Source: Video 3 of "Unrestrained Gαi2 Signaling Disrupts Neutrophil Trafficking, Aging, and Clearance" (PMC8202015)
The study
The authors compare wild-type (WT) neutrophils with neutrophils carrying the G184S mutation in Gαi2, which blocks RGS proteins from binding Gαi2, and test their responses to chemoattractants in culture and in living mice. RGS proteins normally shorten the time Gαi stays active.

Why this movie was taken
To watch neutrophils in and around venules of inflamed cremaster muscle in living, anaesthetised mice. Left panel: mouse reconstituted with WT bone marrow; right panel: mouse reconstituted with G184S bone marrow. Both received intrascrotal IL-1β to inflame the muscle and intraperitoneal AMD3100, a CXCR4 antagonist, to mobilise neutrophils into the blood; the tissue was prepared for imaging from about 90 min after treatment. Cyan: neutrophils, labelled by injected anti-Gr-1 antibody. Blue: venule endothelium, labelled by injected anti-CD31 antibody. Confocal intravital microscopy of z-stacks. The printed clocks (h:min:s) run from 0 to about 1 h in both panels. Scale bar 80 µm.

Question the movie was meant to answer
How do WT and G184S neutrophils behave inside and outside the venules over the hour, and do they differ?

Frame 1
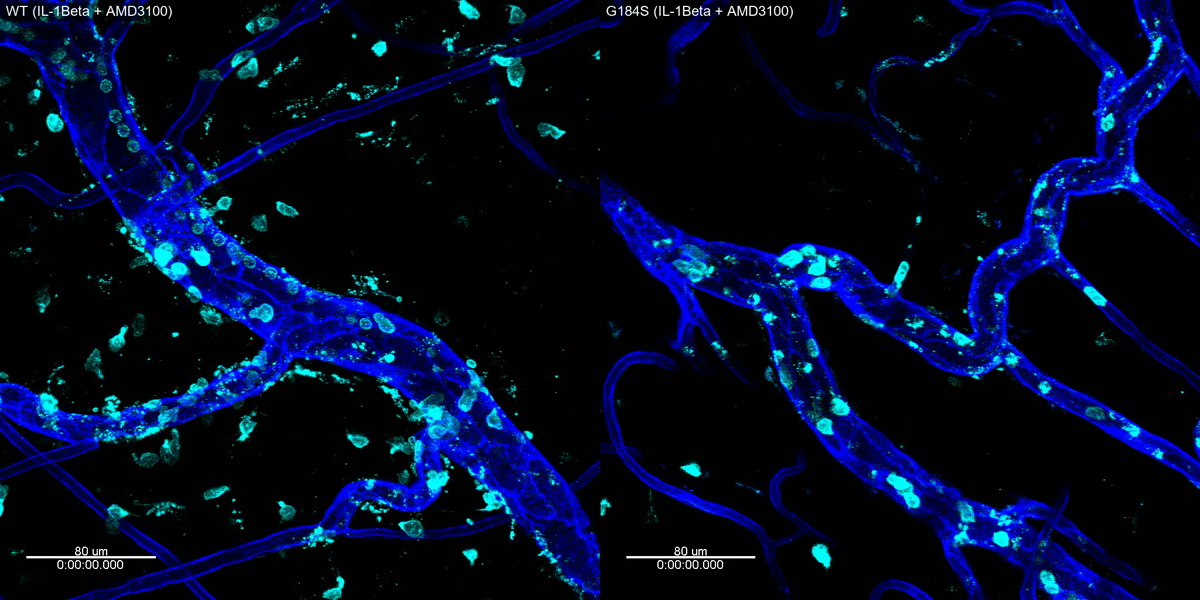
In inflamed muscle, neutrophils leave the blood through venules. IL-1β makes the endothelium display selectins, integrin ligands and chemokines; neutrophils roll, arrest through integrins, crawl, then cross the CD31-lined wall and its basement membrane into the tissue. Chemokine receptors drive much of this through Gαi2, and RGS proteins normally speed GTP hydrolysis so that each signal is brief and the cell can keep reading new cues. G184S Gαi2 escapes that brake, so the movie asks whether prolonged signalling helps or hinders adhesion, crossing and migration. AMD3100 releases marrow neutrophils by blocking CXCR4 retention, enlarging the circulating supply.

Clock zero comes at least 90 min into the response, and the two tissues already differ. In WT, many rounded Gr-1-labelled cells line the venule, others cluster at its wall and branch points, and dozens, many of them irregular or elongated, lie in the interstitium, so emigration is probably well under way. In G184S, most labelled cells remain within vessel outlines, some clumped near a venular junction and others stretched along narrow branches; only a few lie outside. That suggests poor exit, but fewer arriving cells, the narrower venules or uneven inflammation could contribute, and one frame cannot separate stuck cells from moving ones. Small Gr-1 specks may be cell fragments or antibody taken up by other cells.

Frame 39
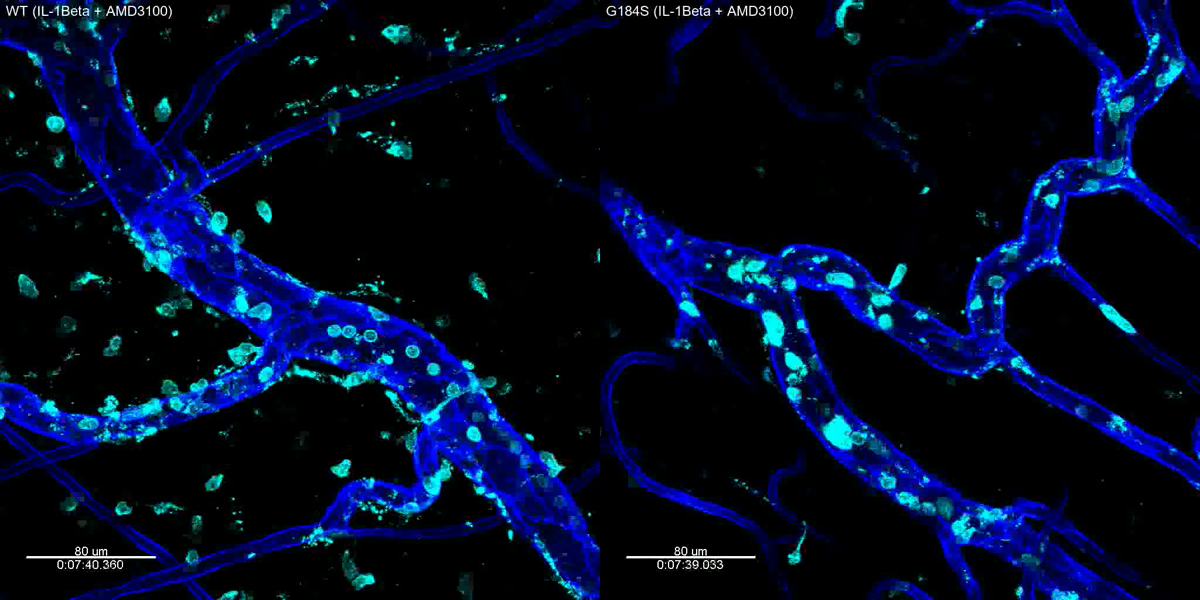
G184S neutrophils are not simply frozen in the vessel. The clump at the venular bend breaks up within about 2.5 min, while new aggregates form in the descending branch by about 4 min and lie farther along it by 7:39. Crawling, cell-to-cell adhesion or flow could each produce this, and cell identity is uncertain between samples. Probably, prolonged Gαi2 signalling leaves integrins active and favours clustering over exit, though slow local flow is an alternative. One elongated cell creeps along a narrow branch, and another sits lodged in a thin capillary that opens from the loop.

The few G184S cells outside are motile too: below the descending branch they stretch, change position and trail Gr-1-labelled specks, so the mutation does not abolish migration.

In WT, rows of smooth, ring-like cells flash up along the middle and lower venule at about 6:40 and change with each fresh image, about every 25 s. A row spans about 100 µm. One neutrophil rolling past while successive depths are scanned would leave such a row, so these are probably cells rolling at several µm/s rather than arrested ones. WT interstitial cells change shape and place. Both populations move, but WT still has far more cells outside; no complete crossing can be followed here.

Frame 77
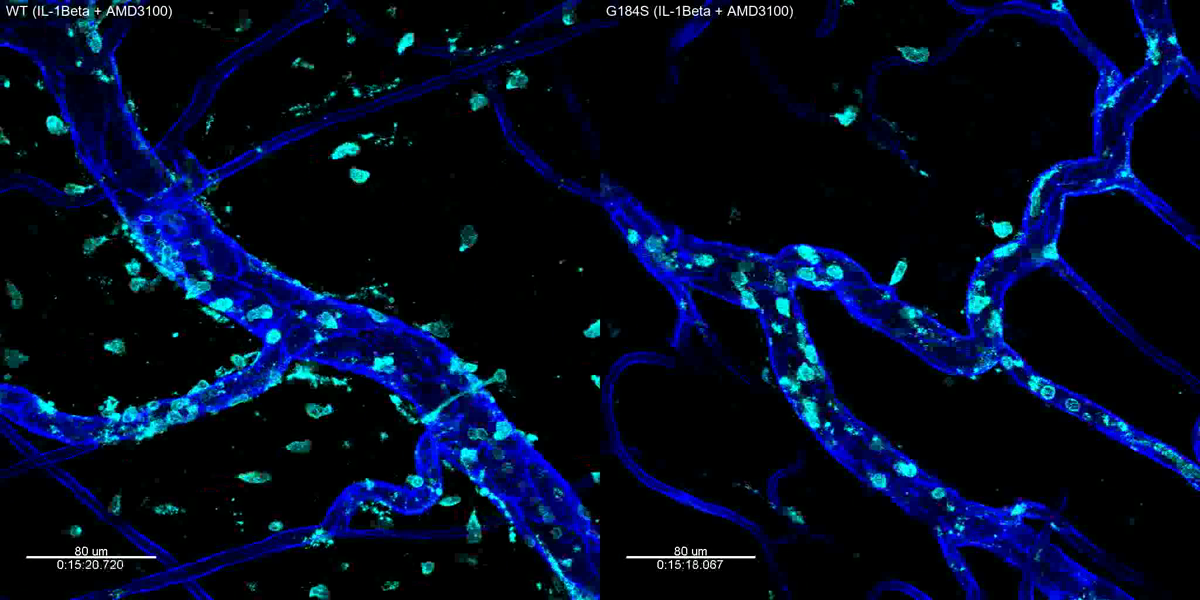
WT neutrophils are now seen leaving the vessel surroundings for the tissue. One cell pressed against the upper venule's outer edge elongates, detaches by about 10.5 min and then travels tens of micrometres away, apparently the same cell throughout. On the opposite side, several cells peel off the perivascular cluster by about 14 min. Neutrophils often pause between endothelium, pericytes and basement membrane, so this may be the final step of exit; the endothelial crossing itself is not resolved.

G184S neutrophils keep arriving and regrouping inside the vessels: packed groups form at the top of the descending branch and lower in it, each dispersing within minutes. Not every bright mass is a clump. Between 9 and 14.5 min, stretched bodies striped with overlapping rings appear in the loop, the right-hand venule and the branch, each for one image. These are probably single cells rolling past during the scan; their tight stripes suggest slower rolling than in WT, from more integrin contact or less flow. WT cells also bunch briefly near the lower side branch, so clustering is not unique to the mutant.

No mutant exit is seen. One cell stays lodged in the capillary mouth beside the loop. Another rises into view in the tissue by about 12 min and drifts toward the right-hand venule, while one or two others roam the interstitium.

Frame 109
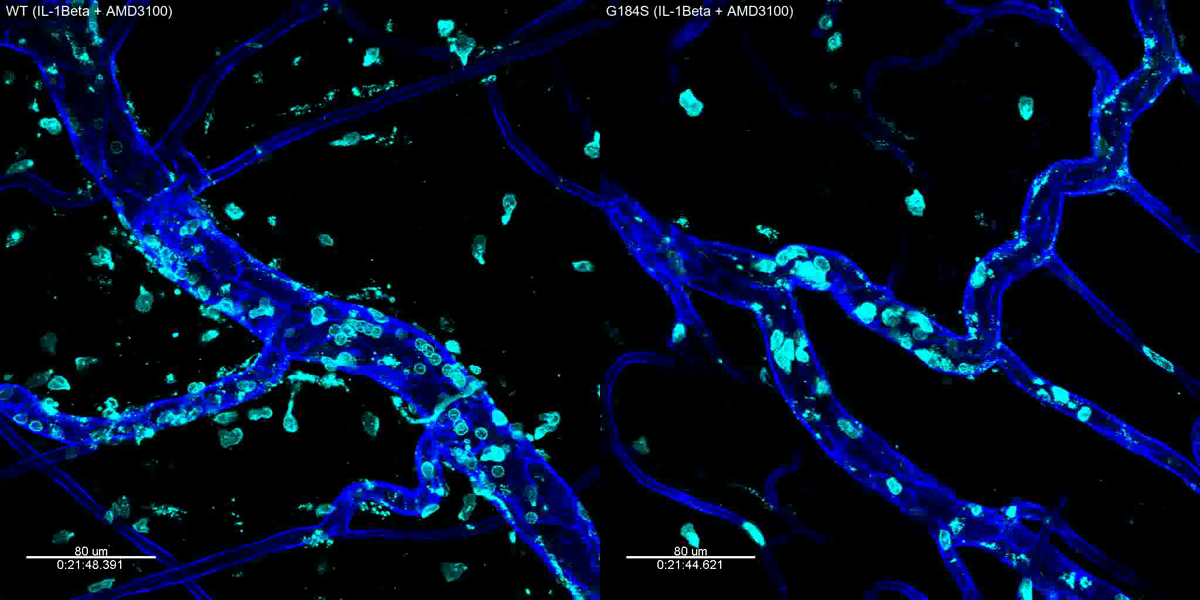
Mutant neutrophils outside the vessels migrate well but linger beside them. The G184S cell drifting toward the right-hand venule touches its wall at about 16 min, creeps along the outer surface for some 2 min, then moves on into the tissue, dropping out of the imaged depth for about a minute; in all it covers roughly 75 µm at about 12 µm/min. Another moves through the interstitium at a similar pace, drawing out a thin rear tail, as if its uropod detaches slowly. Neither was seen emerging, so these tracks show intact motility but not when or how the cells got out. A few more G184S cells now lie outside, though still far fewer than in WT.

Inside the mutant vessels, clusters become larger and last longer: cells pack the descending branch by about 19.5 min, then the loop, with groups persisting for a few minutes. Sustained integrin activation or sluggish flow could explain this.

The cell lodged beside the loop fades and is gone by about 21 min, leaving the faint CD31-lined capillary that had held it; it slipped back into the loop or out of depth.

In WT, ring rows at about 16:45 and 21:30 in the middle and lower venule mark continued rolling, while one cell below the wall stretches away on a long tail, probably completing perivascular detachment.

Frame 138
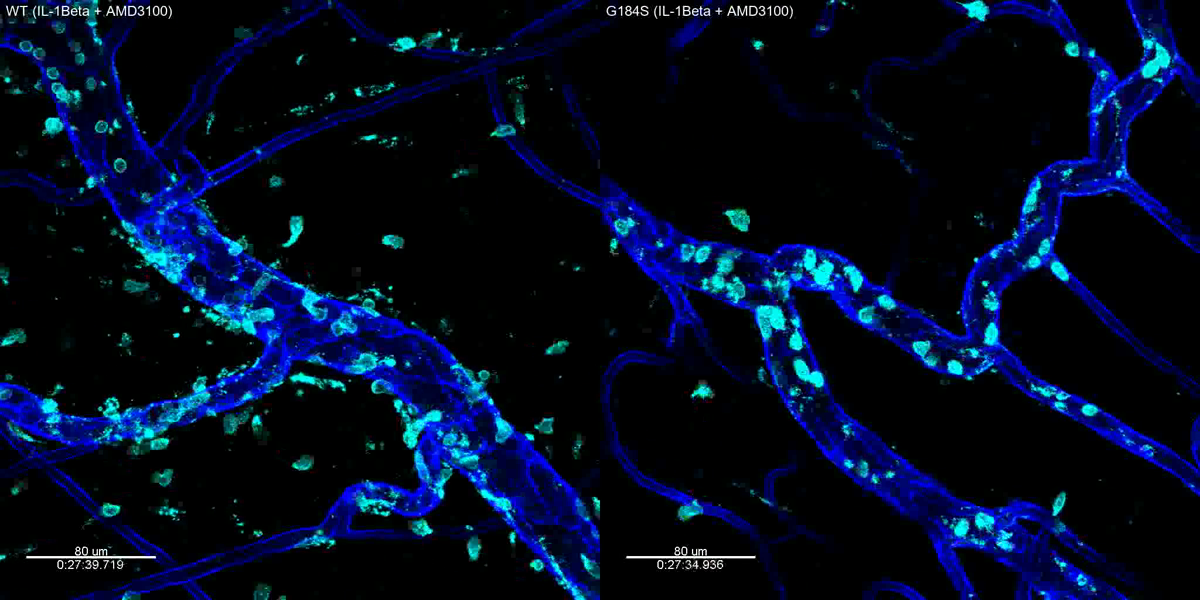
Mutant neutrophils outside the venules migrate briskly, but not simply away from them. One G184S cell, first seen deep in the tissue at about 20 min, heads for the left-hand venule near its junction, covering about 80 µm in under 6 min and still short of the wall at 27:35. Another moves at similar speed beside the descending branch. A third approaches the loop, then fades, probably leaving the imaged depth. They may be following perivascular cues or wandering; prolonged Gαi2 signalling could impair directional sensing, but WT cells also roam in several directions.

Inside the mutant vessels, the large clumps loosen into chains and scattered cells by about 24.5 min, then smaller groups re-form, so cluster growth is not sustained. No mutant exit is seen: the elongated cell that seems to project from the right-hand venule at 27:35 lies inside a CD31-lined capillary. Capillary-lodged cells must not be counted as escaping ones.

In WT, the long-tailed cell below the wall is free by about 23 min, confirming detachment. Rows of rolling cells flash in the middle, lower and then upstream venule, while irregular cells gather at the lower side branch.

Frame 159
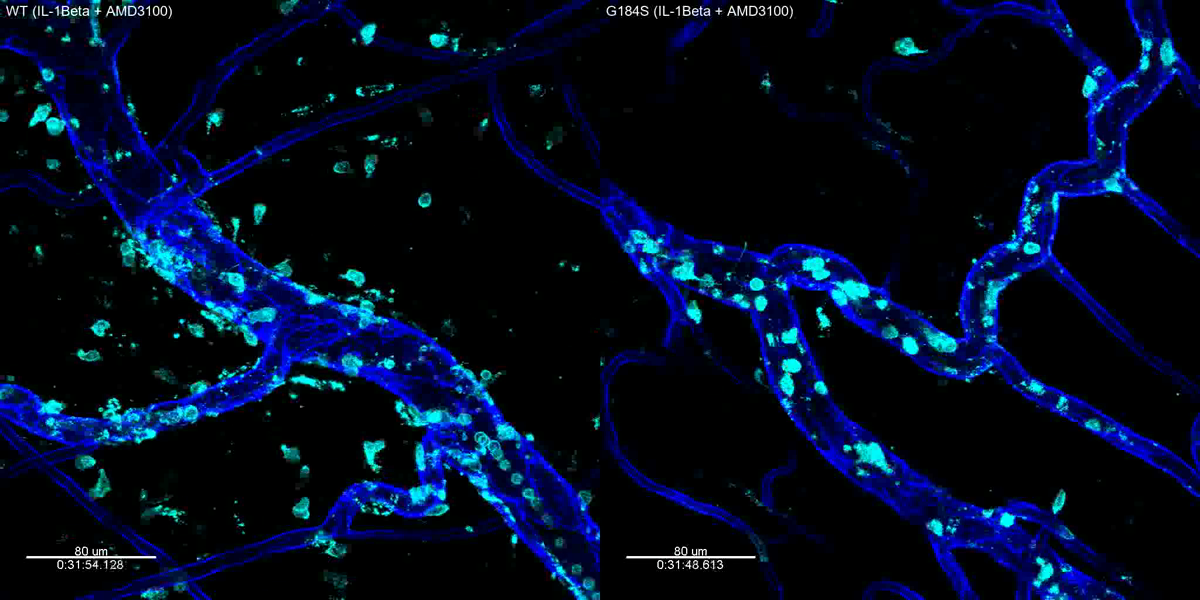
A G184S neutrophil appears to go back into the venule. The cell approaching the left-hand venule overlaps its wall by about 28:35, and over the next minute its body merges with the cells inside the outline while a tail stays pinned at one spot on the wall. A thin Gr-1 strand remains there at 31:48; no such strand was present before the cell arrived, so it is probably membrane drawn out and left at the wall. This fits reverse transendothelial migration, known from cremaster venules after ischaemia or LPS (PMC4504024), although the cell could be sliding over the vessel in this projection. If real, re-entry as well as slow exit would keep mutant numbers outside low.

Mutant neutrophils can also exit quickly. Along the loop's inner wall, one protrudes at about 29 min, elongates half outside by 30 min, is free by about 30:45 and then moves off. So any bottleneck is probably in starting to cross rather than in crossing itself.

Clumps still form and disperse in the descending branch. In WT, rows of ring-like rolling cells pass upstream at about 31:30 and in the lower venule at 31:54, each for one image, while interstitial cells keep roaming.

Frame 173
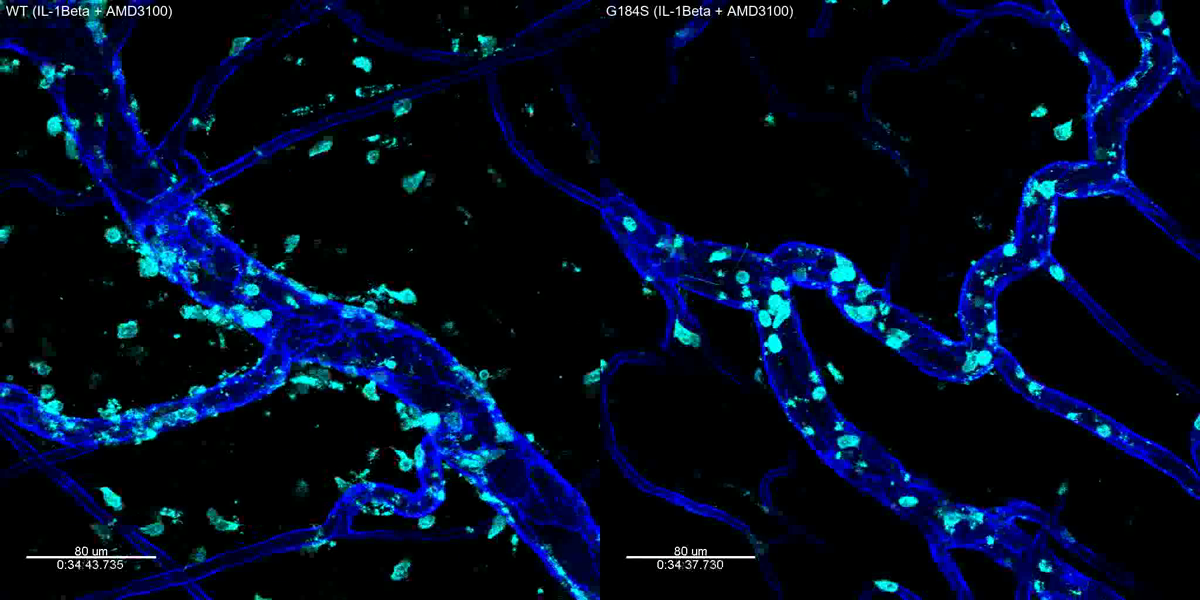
G184S neutrophils outside the vessels cling to venule walls for minutes. On the branch feeding the right-hand venule, a cell lets go by about 33:37 and moves off, but it came from deeper tissue, settled against this wall at about 27 min and crept along it since, so this is perivascular crawling rather than exit. The second cell beside it also rises into view from the tissue, at about 32:10. At the fork of the left-hand venule, one cell slides from the tissue onto the outline by 32:10; from 33:12 a tailed cell backs out at the same spot, its tail still at the wall at 34:37. This may be one cell visiting the vessel or one leaving as another enters. The cell that left the loop earlier travels about 35 µm toward the descending branch, roughly 12 µm/min, so mutant motility remains intact.

Inside that branch, the lower clump breaks up within about a minute, then cells stretch along the vessel axis and repack at its upper junction, again indicating reversible contact or unsteady flow.

The thin strand left by the possible re-entering cell persists at the same wall spot, marking where that cell was anchored but not on which side of the endothelium its body ended.

In WT, no ring-like cells fill the lower venule at the end, whereas perivascular clusters persist and interstitial cells keep roaming.

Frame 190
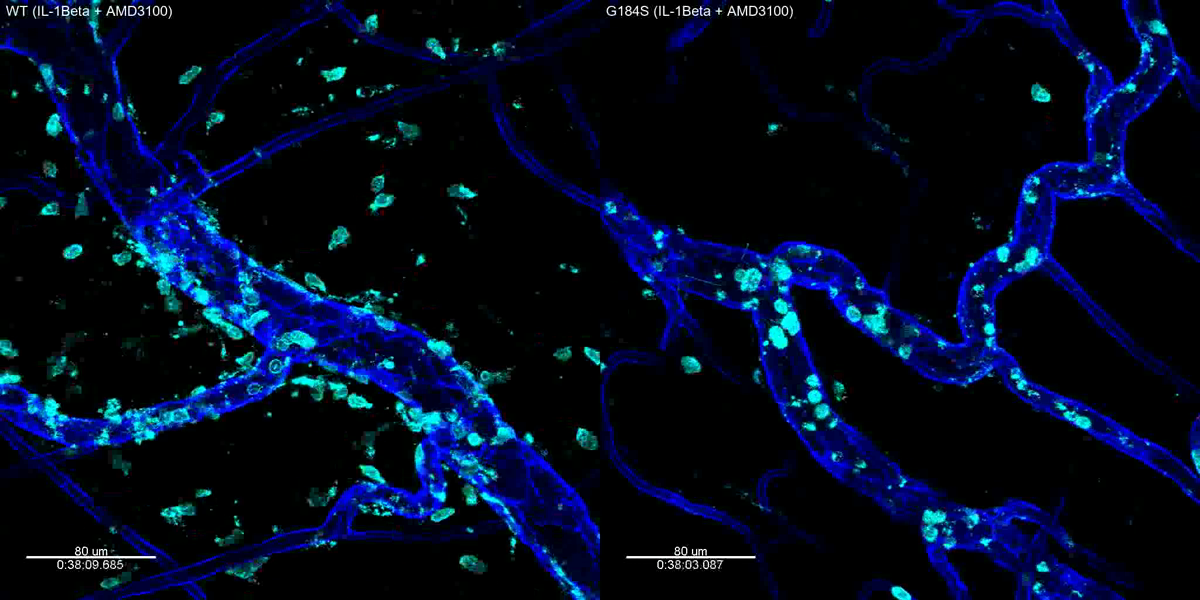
Mutant luminal neutrophils look more like crawlers than cells carried by blood. In the right-hand venule, a bright G184S group leaves the bend and shifts along the vessel by about 40 µm in under 3.5 min, roughly 13 µm/min, far too slow for free flow. Another group in the loop slides toward the descending branch, while cells gather at that branch's upper and lower ends. Integrin-dependent crawling, with cells meeting at junctions, would probably explain this better than sluggish flow. At the left-hand venule's fork, the tailed cell pulls its rear off the wall by about 36 min, then stays within about 20 µm of the vessel; few mutant cells lie outside.

In WT, smooth ring-like cells flash up in the middle venule, then near the junction and upstream, each gone by the next views. These are probably weakly attached, rolling cells, one cell caught in successive optical slices forming a row. By contrast, a WT cell at the side-branch mouth elongates, rounds and spreads into the main venule, consistent with crawling.

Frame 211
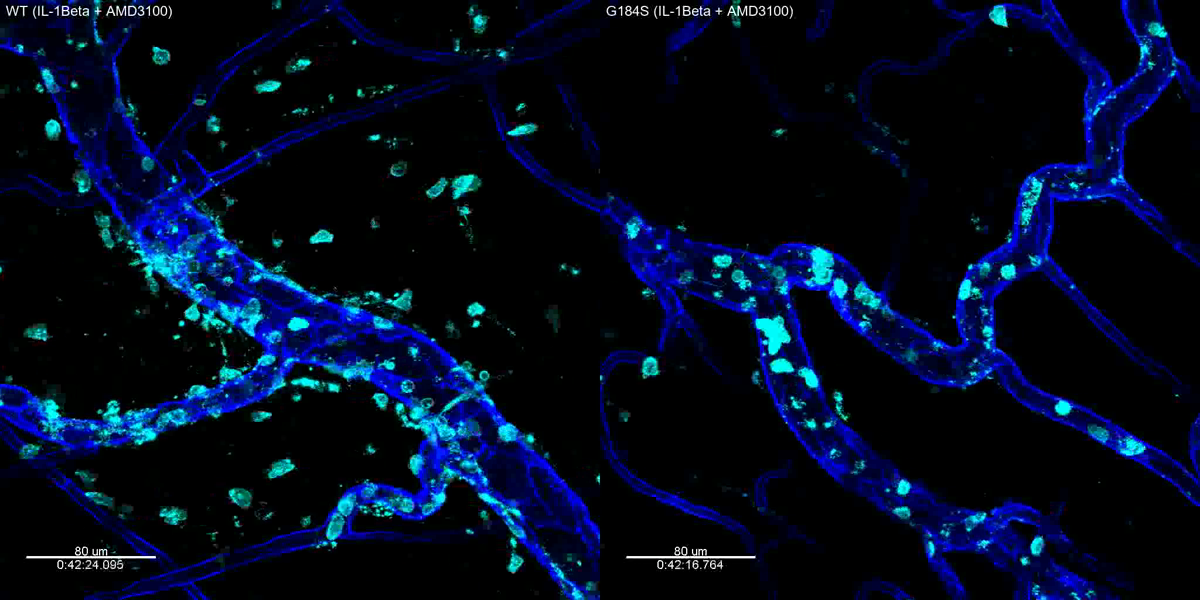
WT neutrophils are completing the last step of exit. Just below the main venule, beside the side-branch mouth, two or three cells leave the perivascular row between about 39 and 41 min, round up or trail tails, and move into the tissue between the branches. A strand of Gr-1 label stays along the wall, so others probably still linger in the perivascular sheath. This supports the wall as a staging area; their endothelial crossing is still not seen.

A G184S neutrophil comes out and apparently goes back. A cell inside the outline near the junction lies outside the loop's top by about 40:00, creeps some 15 µm along the outer wall, then at 41:52 reaches back over the wall with its tail still outside, and by 42:16 lies within the outline. Re-entry would explain this, but crawling over the vessel's surface could look the same.

In G184S, neutrophils also fuse visually into a mass at the top of the descending branch that holds its place for over 3 min, while another group packs the loop and the lower clump disperses. This mass looks firmly adherent, consistent with prolonged integrin activation, though members may exchange. Mutant motility outside remains good: one cell crosses about 50 µm of interstitium, roughly 12 µm/min.

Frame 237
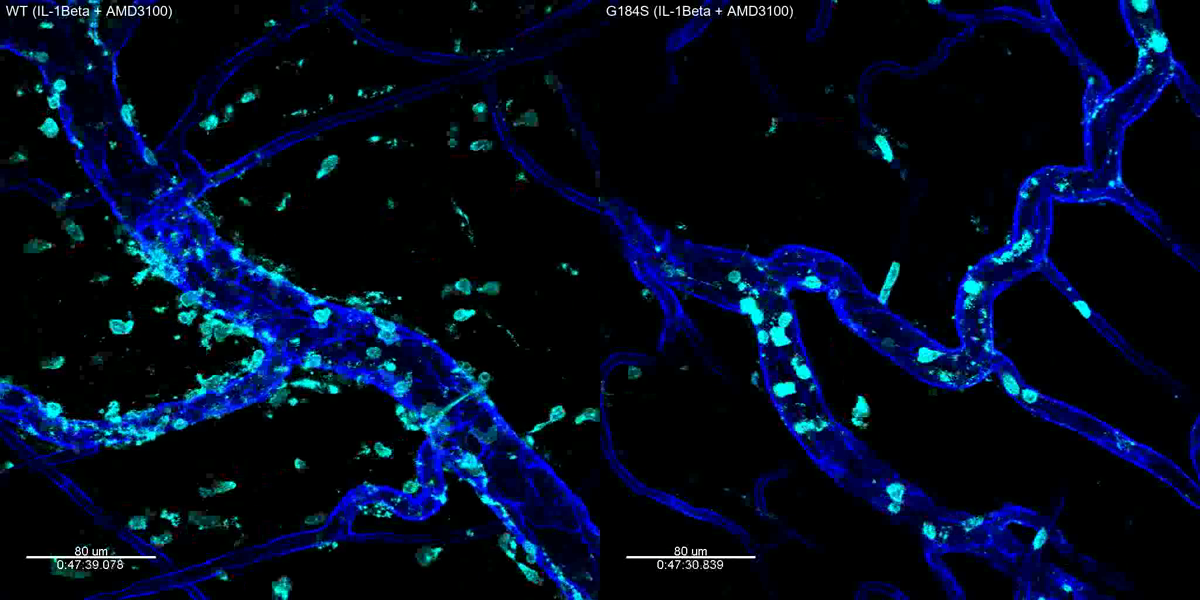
G184S neutrophils do get out in this interval, supporting slow initiation rather than blocked crossing. From the loop's inner side, one that is inside the outline at 43:40 straddles the wall at about 44:15, is free by 45:05 and then reaches the space beside the descending branch. On the loop's far side, another cell moves at the same time into the mouth of the thin capillary that opens there, and by 47:30 it stretches about 25 µm along it. That cell is therefore still inside the vasculature, squeezed into a narrow tube rather than crossing a wall.

The mutant mass atop the descending branch holds until about 45 min, then loosens into separate cells along the branch: firm adhesion, but reversible. One elongated mutant cell covers roughly 100 µm in 3.5 min, unusually fast, and its path follows a faint CD31-lined vessel, so it is probably inside a capillary, partly pushed by flow.

In WT, a row of ring-like cells flashes near the side-branch mouth, again suggesting rolling, while a neighbouring luminal cell shifts about 14 µm and then stays put, firmly adherent. WT still has many more interstitial and perivascular cells.

